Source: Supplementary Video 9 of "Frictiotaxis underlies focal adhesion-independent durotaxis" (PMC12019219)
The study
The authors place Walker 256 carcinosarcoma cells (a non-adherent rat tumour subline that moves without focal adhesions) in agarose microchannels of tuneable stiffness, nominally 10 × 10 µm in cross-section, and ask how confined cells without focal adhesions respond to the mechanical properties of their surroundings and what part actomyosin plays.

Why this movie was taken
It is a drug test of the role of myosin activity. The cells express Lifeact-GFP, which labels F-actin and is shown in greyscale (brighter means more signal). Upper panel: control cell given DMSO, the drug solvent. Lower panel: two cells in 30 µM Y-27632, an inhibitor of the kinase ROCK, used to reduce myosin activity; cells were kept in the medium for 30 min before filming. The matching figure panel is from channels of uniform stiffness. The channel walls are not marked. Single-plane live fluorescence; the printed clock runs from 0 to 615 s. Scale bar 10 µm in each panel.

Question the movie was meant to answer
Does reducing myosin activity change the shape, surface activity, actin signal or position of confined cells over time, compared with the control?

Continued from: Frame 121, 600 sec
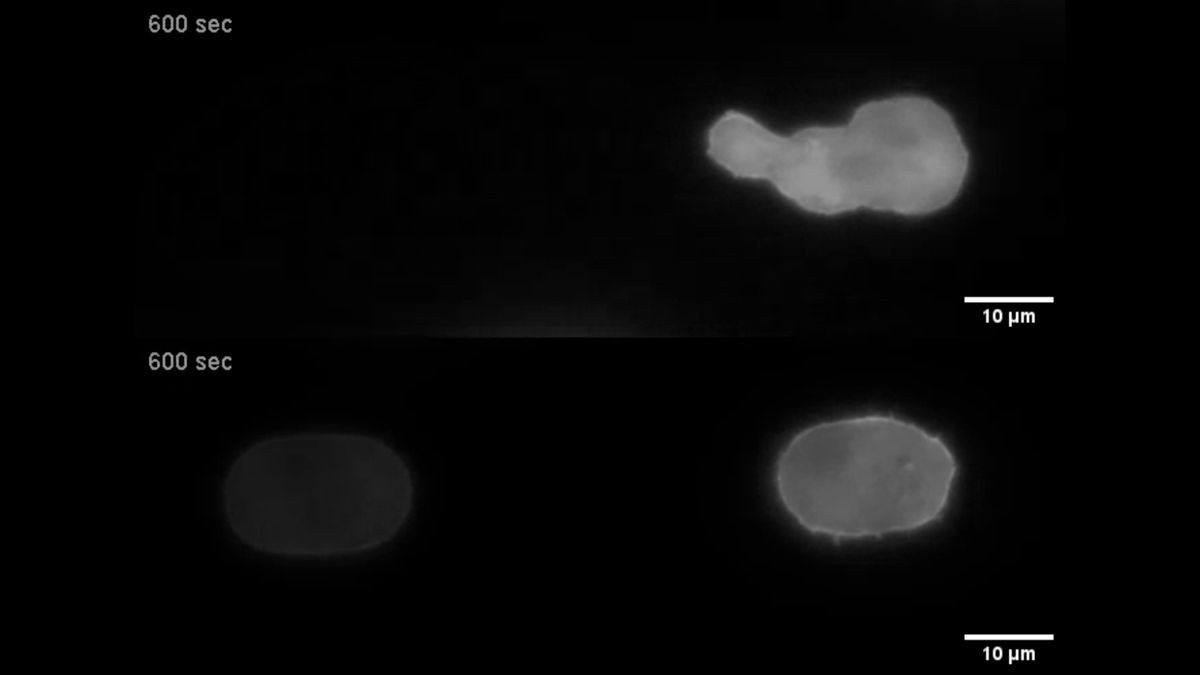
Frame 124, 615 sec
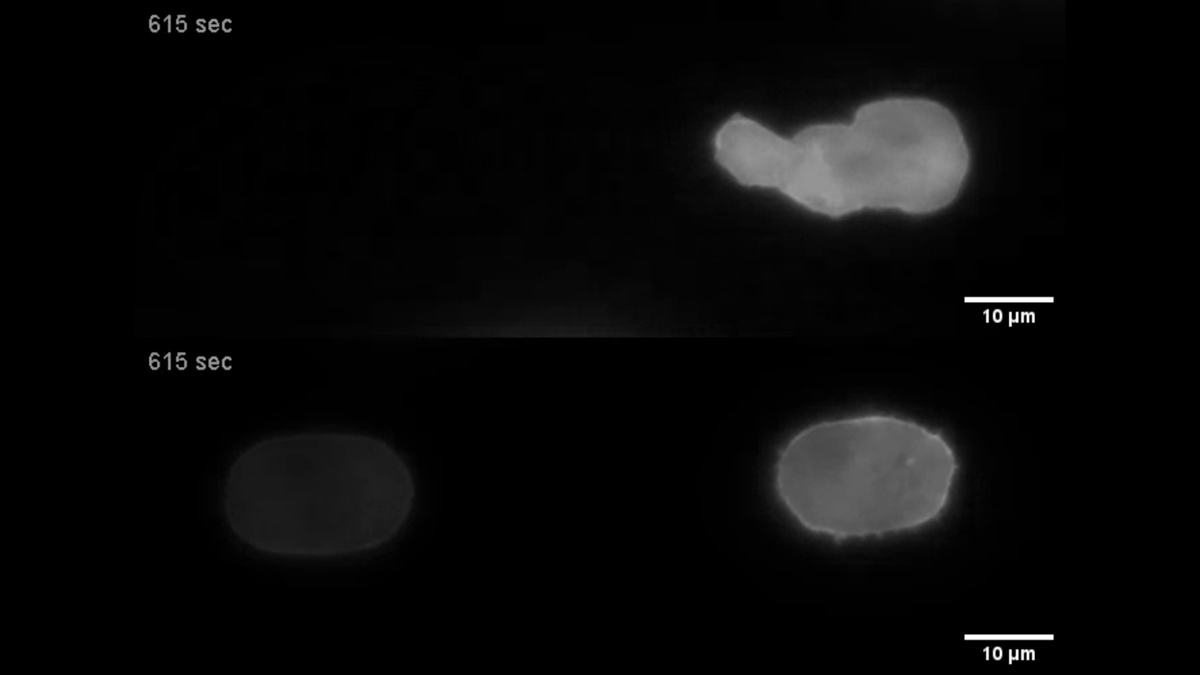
The control cell ends the movie with its rear still closing on a stalled front. The bulb advances just under 1 µm in 15 s while the leading edge stays put, so the cell shortens again, to about 29.5 µm, and the neck becomes almost as wide as the bulb. No new bleb forms. The granular Lifeact band stays in place behind the probable nucleus, and the adjacent flank bends into a sharper corner beside a shallow waist. Contraction there could be building toward the next release, but the movie stops first.

The Y-27632 cells hold position. The brighter one keeps its F-actin rim, short spikes and a few puncta.

Adding up the intervals, the control front has travelled about 58 µm in ten minutes, whereas neither treated cell migrated. The ROCK-inhibited cells thus lack front-rear polarity, blebbing and transport but keep surface actin assembly. Reduced myosin contractility probably explains this, although myosin is not imaged and Y-27632 can affect other kinases. In other work, blebbing Walker cells in an electric field at a third of this dose slowed only from 6.7 to 5.2 µm/min (PMC4749172), so dose or confinement may matter to the complete arrest here.

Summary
Without focal adhesions, the control cell probably moves by contracting its actin cortex, releasing the pressure as blebs at the front and using wall friction to hold its surface. A 2–3 µm neck and uropod-like bulb polarise it from 0 s and prove to be the trailing rear by 75 s. Lobes swell at the front, often at alternating corners, from 15 s. At 210 s a dim bulge rises over a Lifeact-rich line, probably old cortex, and later blebs are absorbed into the advancing body. Front and bulb speed up and slow down together in 15-s steps (correlation about 0.75), as expected if bleb filling and rear retraction share one pressure. The cell travels about 58 µm in 615 s, slowing from roughly 8 µm/min (0–150 s) to 7 (150–345 s), 5 (345–510 s) and 1 (510–615 s). As the front stalls, the rear closes up and the cell shortens from about 33 to 29.5 µm. Both Y-27632 cells stay within about a micrometre of their starting positions. The brighter one absorbs its blunt end by about 90 s and then remodels only spikes, ruffles and corners; the dim one lengthens by barely a micrometre.

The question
Yes, the cells differ, but the movie answers only partly. For position and surface activity the contrast is clear: the control blebs and travels (0, 150, 345 and 510 s), whereas neither treated cell visibly blebs or migrates. In shape, treated cells end oval or oblong, without neck or bulb (615 s). Actin is less clear: the brighter treated cell keeps an F-actin rim, while the control holds granular Lifeact behind its probable nucleus from 0 s. The control's Lifeact brightens by about a quarter over the first 300 s while both treated cells stay nearly constant, but focus or uneven illumination along its path could cause that. The dim cell probably expresses little reporter, so intensities cannot be compared between cells. With three cells, no pre-drug frames, no myosin signal and possible off-target kinases, the movie supports a myosin role without proving it. In an electric-field chamber, 10 µM Y-27632 only slowed blebbing Walker cells, from 6.7 to 5.2 µm/min (PMC4749172), so the arrest here may depend on dose or confinement.

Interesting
First, the control's neck widens from 2–3 µm (0–150 s) to about 4–4.5 µm by 300 s, while the cell still moves near 7 µm/min, and to about 5.5–7 µm at 510–615 s. Widening therefore begins before the clear slowing. Rear constriction may be failing gradually, or cytoplasm and cortex may simply accumulate at the rear. The widening is clear; its cause is uncertain. Imaging myosin light chain and locally inhibiting or photoactivating contraction at the neck would test this.

Second, flank humps keep nearly fixed channel positions while the front passes (15–45, 90–120, 330–345 and 435–510 s), though the last one is then drawn forward. Surface may be transiently held by wall friction, perhaps where sideways blebs press on the wall. I am moderately confident; tracking cortical speckles in channels with altered wall friction and embedded beads would test it.

Third, the brighter treated cell bears fine spikes throughout, whereas the control shows clear ones only briefly, on its slowing rear bulb (540–555 s). Low contractility may favour filopodia-like assembly, or these cells may simply differ. Confidence is low, since the dim cell shows no clear spikes. Drug washout, blebbistatin, and formin or Arp2/3 inhibition in many cells would separate these.

